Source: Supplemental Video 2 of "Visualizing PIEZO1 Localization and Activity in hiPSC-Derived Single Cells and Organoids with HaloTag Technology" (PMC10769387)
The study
The authors used CRISPR to fuse a HaloTag to the C-terminus of endogenous PIEZO1, a mechanically activated ion channel, at both gene copies in human induced pluripotent stem cells (WTC-11). They differentiate these cells into several cell types and label the channel with fluorescent HaloTag ligands.

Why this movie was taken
It is one of three matching movies (endothelial cell, keratinocyte, neural stem cell) made to examine the labelled channel in differentiated cells. It shows a live keratinocyte labelled with the JF646 HaloTag ligand, which marks PIEZO1-HaloTag and does not respond to calcium. Single greyscale panel, TIRF microscopy, which favours signal close to the coverslip. No drug or mechanical stimulus is mentioned. Acquired at 10 frames per second for 2 min; the file has 360 frames, so about 0.33 s per frame on average. Printed clock 00:00 to 02:00 min. Scale bar 10 µm.

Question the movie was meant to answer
How is the PIEZO1-HaloTag signal distributed in a keratinocyte, and what, if anything, does it do over 2 min?

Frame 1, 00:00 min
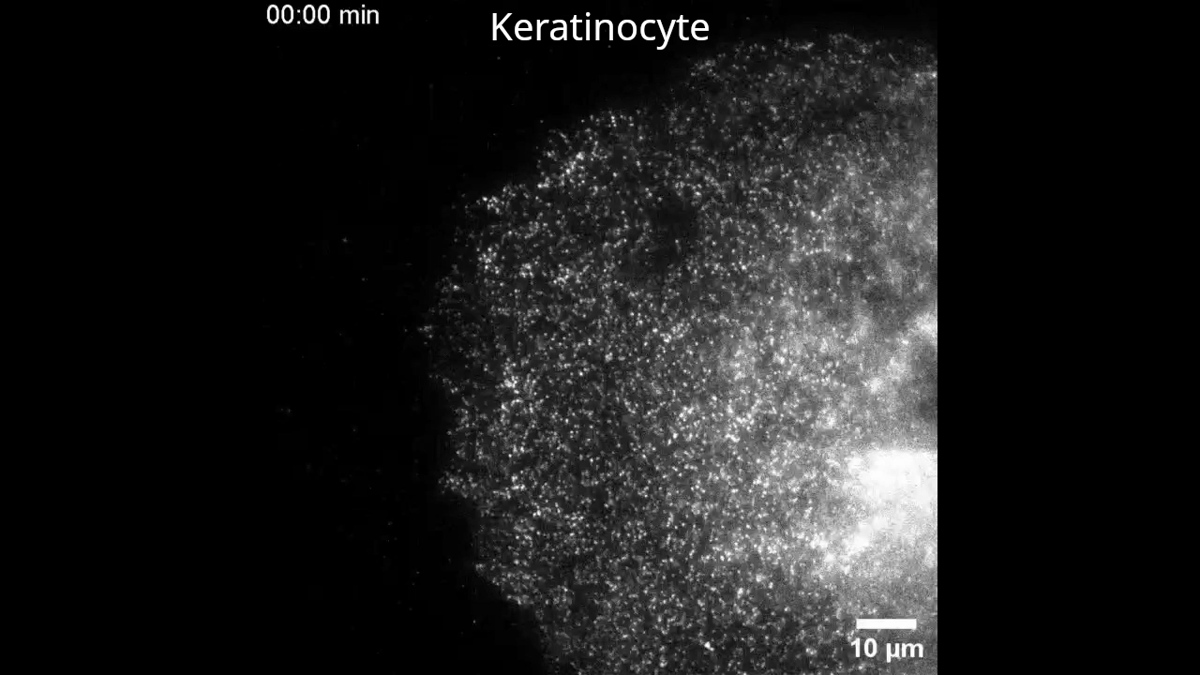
A keratinocyte, an epidermal cell built to spread and migrate, carries PIEZO1 in its membranes. PIEZO1 is a trimeric channel that membrane tension opens, letting in calcium and other cations. Because both gene copies carry the HaloTag, the JF646 signal reports channel at its native expression level, and it shows where PIEZO1 is, not whether it is open. In mouse keratinocytes, PIEZO1 enrichment comes and goes at the wound edge, where it promotes retraction and slows closure (PMC8577841). Here the cell is unstimulated, so the movie asks how the channels are arranged and whether they move on their own.

At the start the cell is broadly spread, with only part of it in view. PIEZO1 forms roughly two thousand resolvable puncta, about one per 4 µm² across the thin, adherent periphery and probably mostly in the basal membrane; each may hold one channel or several. Puncta are locally denser in patches near the scalloped free margin, but form no continuous edge band. Toward the thicker cell centre they overlie haze and a saturated patch beside a dark zone, possibly the nucleus. This glow could be PIEZO1 in ER, Golgi or endosomes, or autofluorescence caught by imperfect TIRF, so it cannot be read as more surface channel. One frame cannot show mobility.

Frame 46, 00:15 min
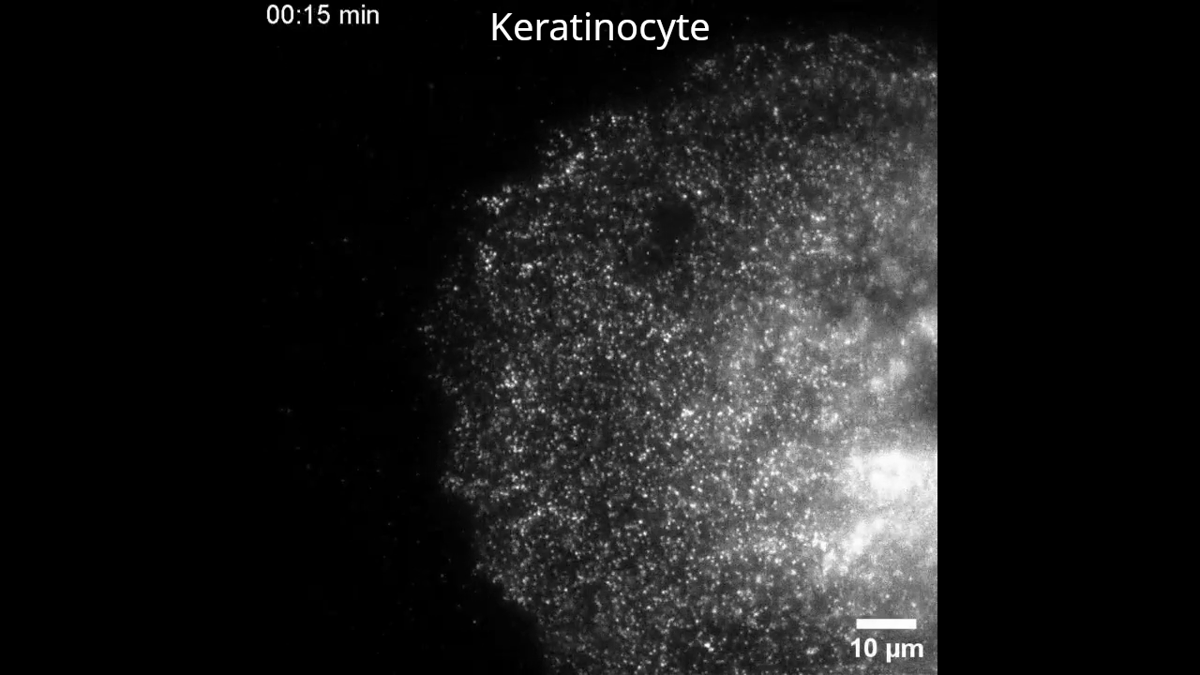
PIEZO1 separates into a mobile majority and a sizeable minority that hardly moves, while its cell-wide distribution holds. Most peripheral puncta at 15 s no longer match those at the start, but about three in ten are still within a quarter of a micrometre of a starting position, where chance would give about one in twenty. Nearly half of the brightest ones match. Lateral diffusion is the likeliest cause of the reshuffling; at the rate measured in neural progenitors (PMC6685976) a channel would travel about 2 µm in this time. Vesicle delivery, uptake, blinking or axial movement could also contribute. The stationary puncta fit the immobile class, about 40% of PIEZO1 tracks, found in fibroblasts and endothelial cells (PMC12820997). Here they are commonest in the outer few micrometres, including the groups beside the scallops, and may be tethered, although reoccupied sites would look similar.

A puncta-poor zone several micrometres wide, well inside the margin, also stays put. The membrane may lift off the glass there, but one sharp punctum holds still inside it and another at its rim, so at least part of the surface is probably close to the glass, unless these are particles stuck below the cell. The saturated central patch fades and shrinks, more likely through bleaching than channel loss. Nothing indicates net flow or edge enrichment.

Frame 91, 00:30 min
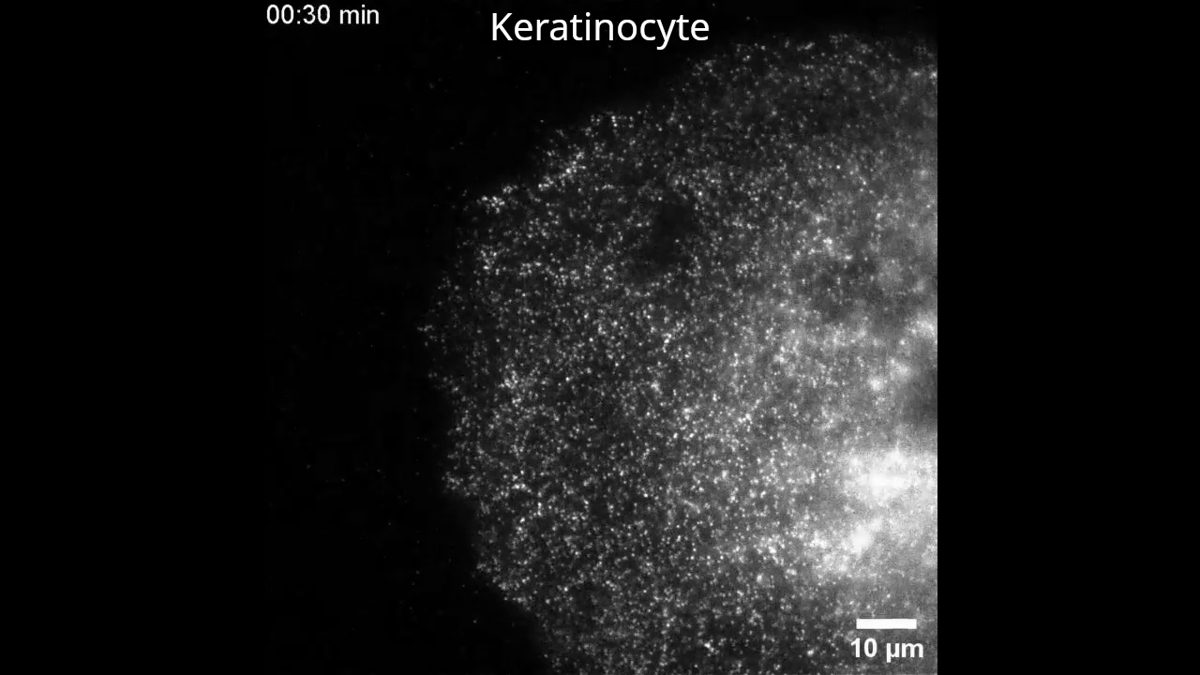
PIEZO1 keeps exchanging positions locally without changing its overall layout, as expected of a population near steady state in which some channels diffuse and others are held. Between 15 and 30 s about two thirds of peripheral puncta fail to match up, and the pattern already differs over steps of two to three seconds, yet about a third keep their place, again more often the bright ones. The keratinocyte's margin neither advances nor retracts. Two groups beside the upper scallops still hold. A small cluster nearer the cell centre looks weaker at 30 s, but the whole image loses sharpness at that moment, so this says little about how stable the cluster is.

The puncta-poor zone persists, its core still about half as bright as its surroundings, and the punctum inside it has not moved. This does not prove a barrier: at the diffusion rate measured in neural progenitors, channels would travel only about 3 µm in 30 s, too little to fill it reliably.

The bright structures in the thick central region change shape slightly, especially the elongated one, which fits moving intracellular compartments. Their gradual dimming, like that of many puncta, still looks mostly like bleaching.

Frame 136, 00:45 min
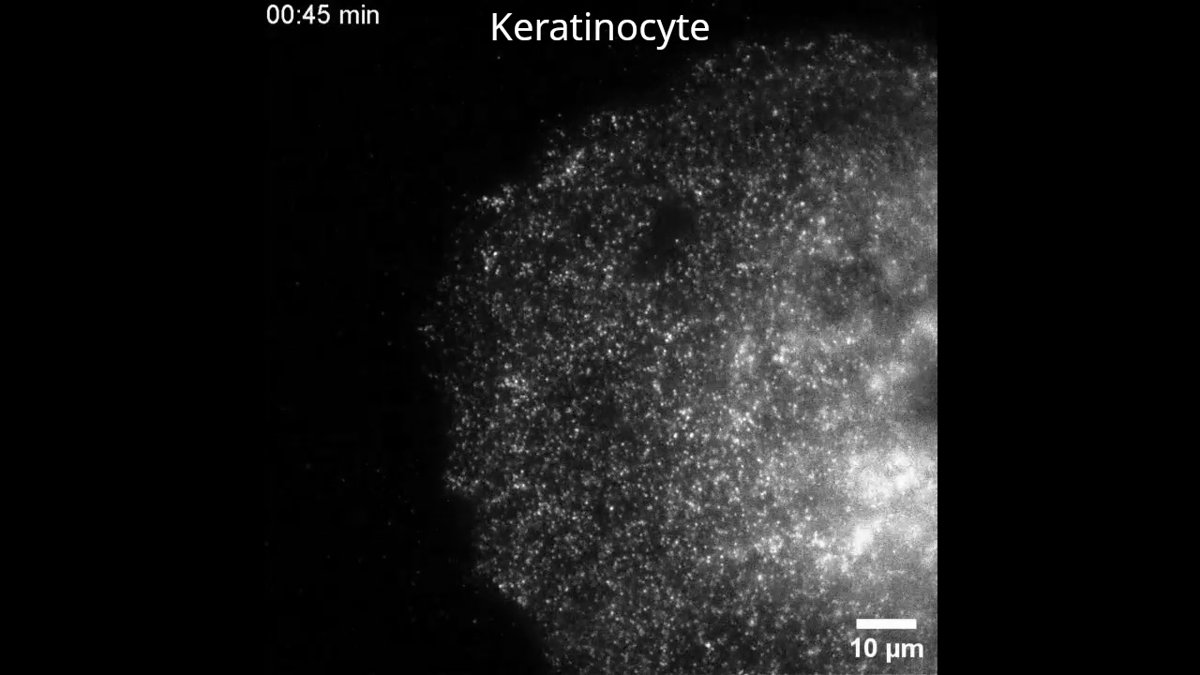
PIEZO1 continues to reshuffle locally without being redistributed across the keratinocyte. Between 30 and 45 s about four in ten peripheral puncta keep their positions and the rest do not match, while the margin stays still and the two groups beside the upper scallops keep their places. One of these groups has dimmed somewhat more than the surrounding puncta and the other hardly at all. Bleaching fits the overall decline, but does not show whether the groups hold the same channels or exchange them.

The puncta-poor zone keeps its dark core, with the same punctum fixed inside it. Its persistence fits a lasting local condition, such as membrane lifted off the glass over most of the area or restricted channel entry.

Where the periphery meets the thicker centre, a hazy elongated patch a few micrometres long emerges by about 37 s and remains. An intracellular compartment, or a membrane fold, may have moved closer to the glass; this need not mean new PIEZO1 at the surface. The saturated central glow keeps fading, again mostly explained by bleaching.

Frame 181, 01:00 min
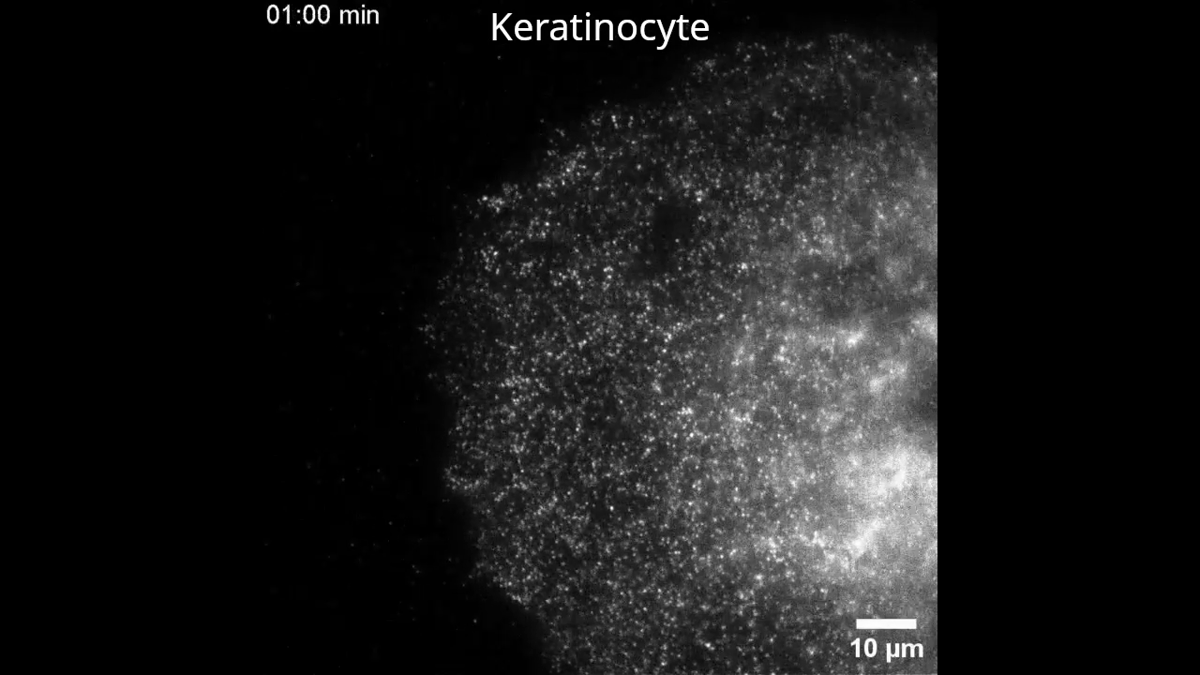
PIEZO1 stays in the same local steady state at the surface, while membranes in the thick central region are remodelled more visibly. About six in ten peripheral puncta fail to match between 45 and 60 s and the rest stay put, and the keratinocyte's margin, the groups beside the upper scallops and the puncta-poor zone all persist. After a minute with no edge band or net flow, undirected motion of some channels among others that are held still fits best.

In the central region, a patch above the saturated glow brightens from about 52 s into a compact spot by 60 s, while its surroundings dim. Bleaching cannot cause local brightening, so labelled material has probably gathered there or moved closer to the glass, perhaps in an endosome or secretory compartment. The hazy patch that appeared by 37 s is strongest near 52 s and has lost contrast by 60 s, so it was less lasting than I suggested; sinking away from the glass or dispersal could explain that. The elongated compartment farther in changes shape but stays in place.

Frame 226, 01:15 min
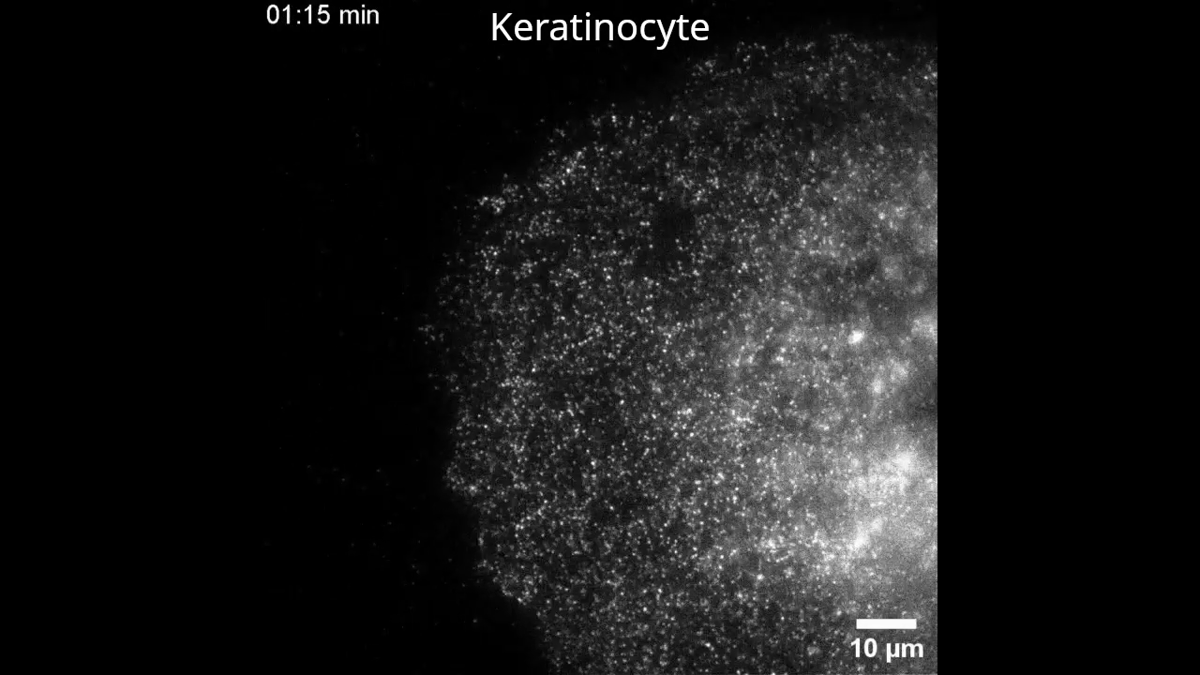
The keratinocyte keeps PIEZO1 in the same locally exchanging steady state, while one compartment in the thick central region condenses further. The patch that brightened by 60 s tightens into a small, well-defined body by about 70 s and stays in place to 75 s, even as the saturated glow below it fades. Its persistence favours labelled material gathering in, or settling close to the glass within, one organelle. An endosome, lysosome or secretory compartment are all possible, and autofluorescence is not excluded. It does not fuse visibly with the membrane or spread into surface puncta, so nothing shows channel delivery.

Over half of the peripheral puncta again change position, but about four in ten hold, and a small cluster between the periphery and the centre holds through the interval, as do the groups beside the upper scallops. Longer-lived sites are therefore not confined to the margin. The puncta-poor zone keeps the same dark core, and the two puncta fixed in it and at its rim are still there after 75 s. The margin does not move.

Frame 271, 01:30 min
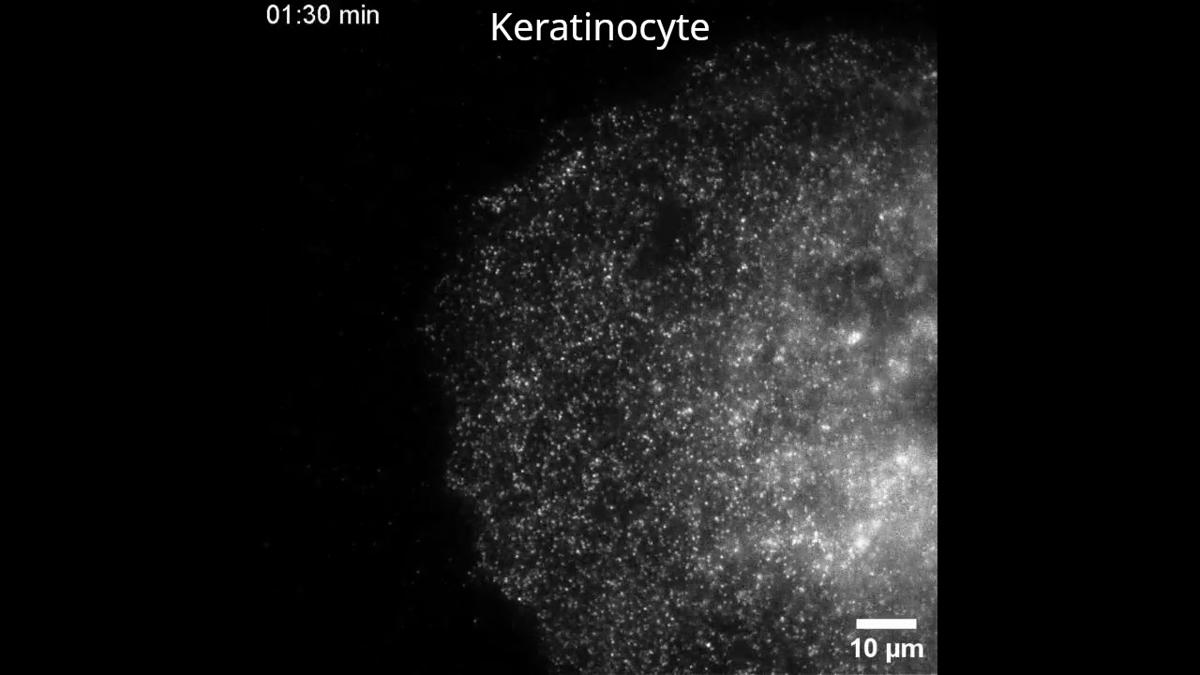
PIEZO1 remains in local exchange without net redistribution. The small cluster between the periphery and the thicker centre weakens at its core by about 90 s, yet its site stays denser than its surroundings. A general loss of sharpness in these seconds also flattens it, so dispersal of the channels is not established. The groups beside the upper scallops are dimmer but keep their places. About four in ten peripheral puncta hold position while the rest rearrange along an unmoving margin.

The puncta-poor zone keeps its dark core. At the diffusion rate measured in neural progenitors, a mobile channel would travel about 5 µm in 90 s, enough to begin blurring such a zone. Its persistence therefore argues more strongly for a lasting local condition, such as membrane held off the glass over most of it or restricted entry. The punctum that stays fixed inside it makes complete lift-off less likely.

The compact central body stays in place but dims, as does the glow below it. Bleaching probably explains most of this, and no channel delivery is visible. The hazy patch at the edge of the thick region brightens again briefly near 82 s, so it waxes and wanes in one place.

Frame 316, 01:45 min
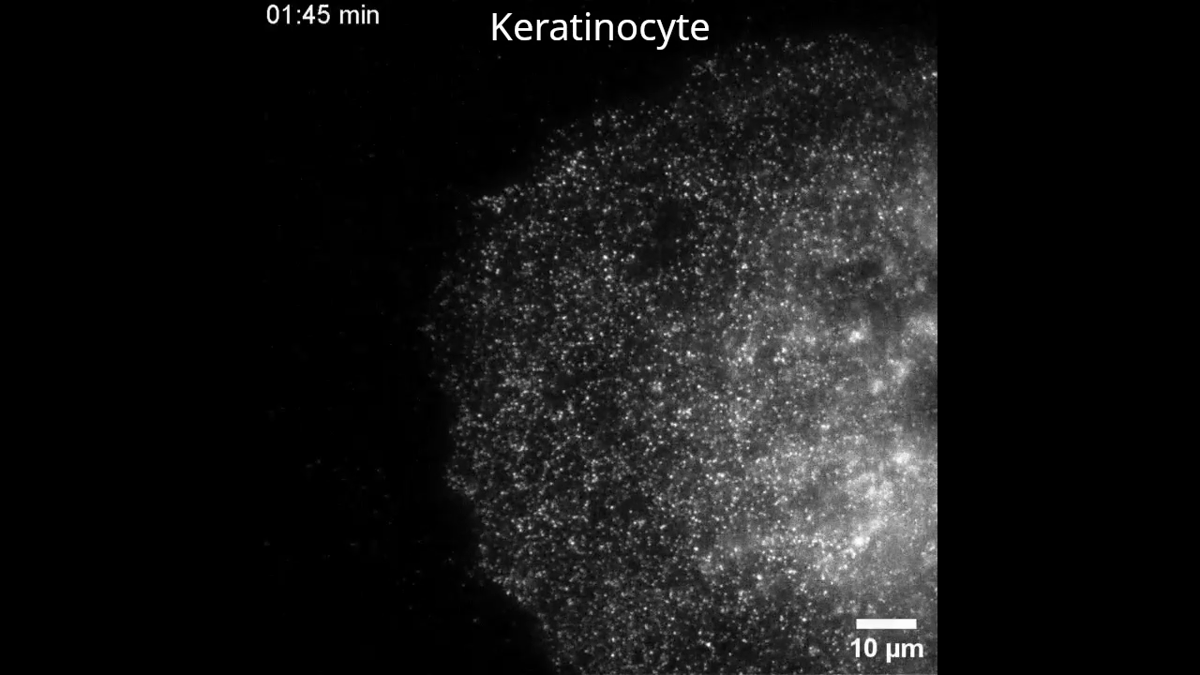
PIEZO1 at the surface continues its local exchange, with somewhat over four in ten peripheral puncta holding position, while compartments in the thick central region fluctuate without travelling. The elongated body at the lower edge of the glow has a bright compact end with a fainter extension. The extension is hard to see around 93–97 s but is plain by 99 s, when the whole image sharpens, so this is weak evidence for the body contracting and re-extending. The compact body higher up dims a little but holds its place, and neither visibly releases puncta into the membrane. The hazy patch where the periphery meets the thick centre returns from about 97 s, at the spot where it appeared earlier, probably as the same compartment or fold comes back toward the glass.

More puncta stand out over the central region from about 98 s, but this does not mean channels arriving: the change is abrupt and also affects the periphery, as a focus or image-quality change would, and the haze behind them has faded.

The margin and the groups beside the upper scallops hold. Puncta near its narrow middle make the puncta-poor zone look smaller at 105 s, though its dark core has not filled.

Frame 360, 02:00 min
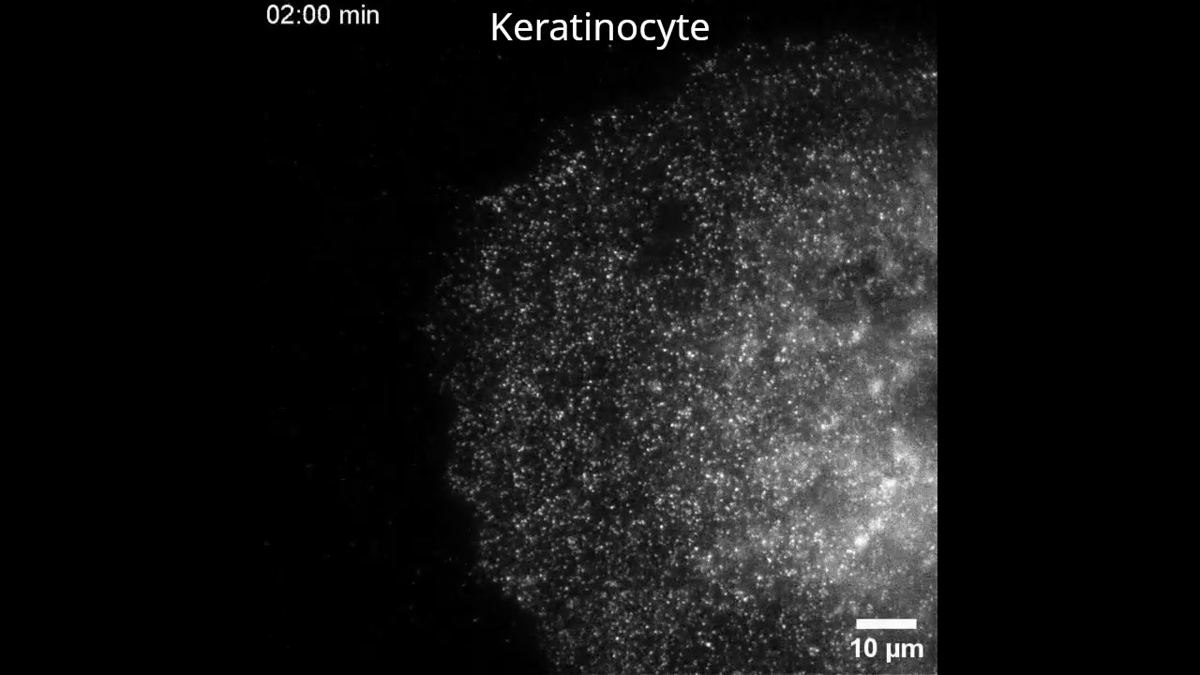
PIEZO1 ends the two minutes as it began: partly mobile and partly held, with no net redistribution in this unstimulated keratinocyte. About 45% of peripheral puncta keep their place over this last interval, while the margin and the dimmer groups beside the upper scallops hold. About eighty sites in the periphery have carried a punctum almost throughout the two minutes, where chance would give about three. Most have dimmed only about as much as the cell, which fits several dyes per site or repeated reoccupation. The puncta-poor zone is distinct at 110–120 s, its core still about half as bright as its surroundings, and the two fixed puncta remain, strengthening the case for a lasting local condition that leaves at least those spots near the glass.

The small cluster between periphery and centre stays faintly recognisable, so its site outlasts its fluctuations in brightness. The hazy patch beside it is strongest near 114 s, then fades.

Within the central glow, a compact spot spreads into a diffuse patch by about 110 s, and another spot stands out a few micrometres away by 120 s, probably through compartments reshaping or shifting near the glass. The body at the lower edge stays put with a short extension. Overall dimming still fits bleaching. Nothing shows directed transport or channel delivery, and this label cannot report gating.

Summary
PIEZO1 in this unstimulated keratinocyte behaves as a mixed population near steady state, some channels mobile and others held in place. Membrane tension opens PIEZO1 to let in calcium and other cations, so where channels sit could set where a cell senses force. At 0 s, roughly two thousand resolvable PIEZO1 puncta cover the visible cell, denser in patches near the scalloped margin. The pattern already differs over two to three seconds, probably mainly through lateral diffusion. Yet 30–45% of peripheral puncta keep their position over any 15 s, against about 6% by chance, and more of the bright ones do. The cell-wide pattern holds to 120 s, with no net flow or edge band, while the margin barely moves. Two groups beside the upper scallops and a puncta-poor zone behind them persist throughout.

In the thick centre, hazy compartments change shape. One patch brightens from about 52 s, condenses by about 70 s, then dims in place by 120 s. Another, at the edge of the thick region, brightens and fades repeatedly in one place, most strongly near 52 and 114 s. Overall dimming, about a quarter, fits bleaching. No delivery of channels to the surface is visible.

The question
The movie answers this largely. Distribution is clear: PIEZO1-HaloTag forms discrete puncta across the visible basal periphery, unevenly dense, with haze and bright structures over the centre that may be intracellular channel or autofluorescence. Behaviour is two-sided: most puncta move within 15 s, but a large minority stay put, most often in the outer few micrometres. About eighty sites are occupied almost throughout the two minutes. Any average displacement of the pattern is under 0.01 µm in 3 s, so there is no detectable net flow. Immobile and mobile PIEZO1 classes are known from fibroblasts and endothelial cells (PMC12820997). In the matching endothelial movie fewer puncta hold their place, about 10–15% after 15 s against 23–36% here by the same measure, both corrected for chance, so this keratinocyte seems to hold more of its channels, though only one cell of each is shown. Bleaching, blinking and changing sharpness limit longer comparisons. Diffusion rates and channels per punctum remain unknown, only part of one cell is visible, and JF646 cannot report gating.

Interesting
1. A puncta-poor zone several micrometres wide lasts 120 s despite mobile neighbours, its core steady at about half the surrounding brightness. The membrane may be lifted off the glass, or channel entry restricted. Two puncta stay fixed in it and at its rim throughout, so lift-off is probably not complete. Persistence is certain, cause unknown. A membrane dye with interference reflection would show lift-off; single-channel tracking at its border would test exclusion.

2. PIEZO1 groups beside the upper scallops keep not only their places but much of their internal arrangement of puncta for two minutes, which elsewhere is largely lost. They may mark adhesions or folded membrane that hold channels or are repeatedly reoccupied. PIEZO1 puncta in mouse fibroblasts move less in structures resembling focal adhesions (PMC12820997). I am fairly sure of the sites, not of channel identity. Co-imaging paxillin and a membrane dye, with sparse HaloTag labelling, would separate these.

3. One central body condenses between about 52 and 70 s and stays in place afterwards while dimming. It could be PIEZO1 gathering in an endosome, lysosome or secretory compartment. The brightening is real, but PIEZO1 content is uncertain. Unlabelled and untagged controls would test autofluorescence and nonspecific dye; Rab5, LAMP1 or Golgi markers would identify it.

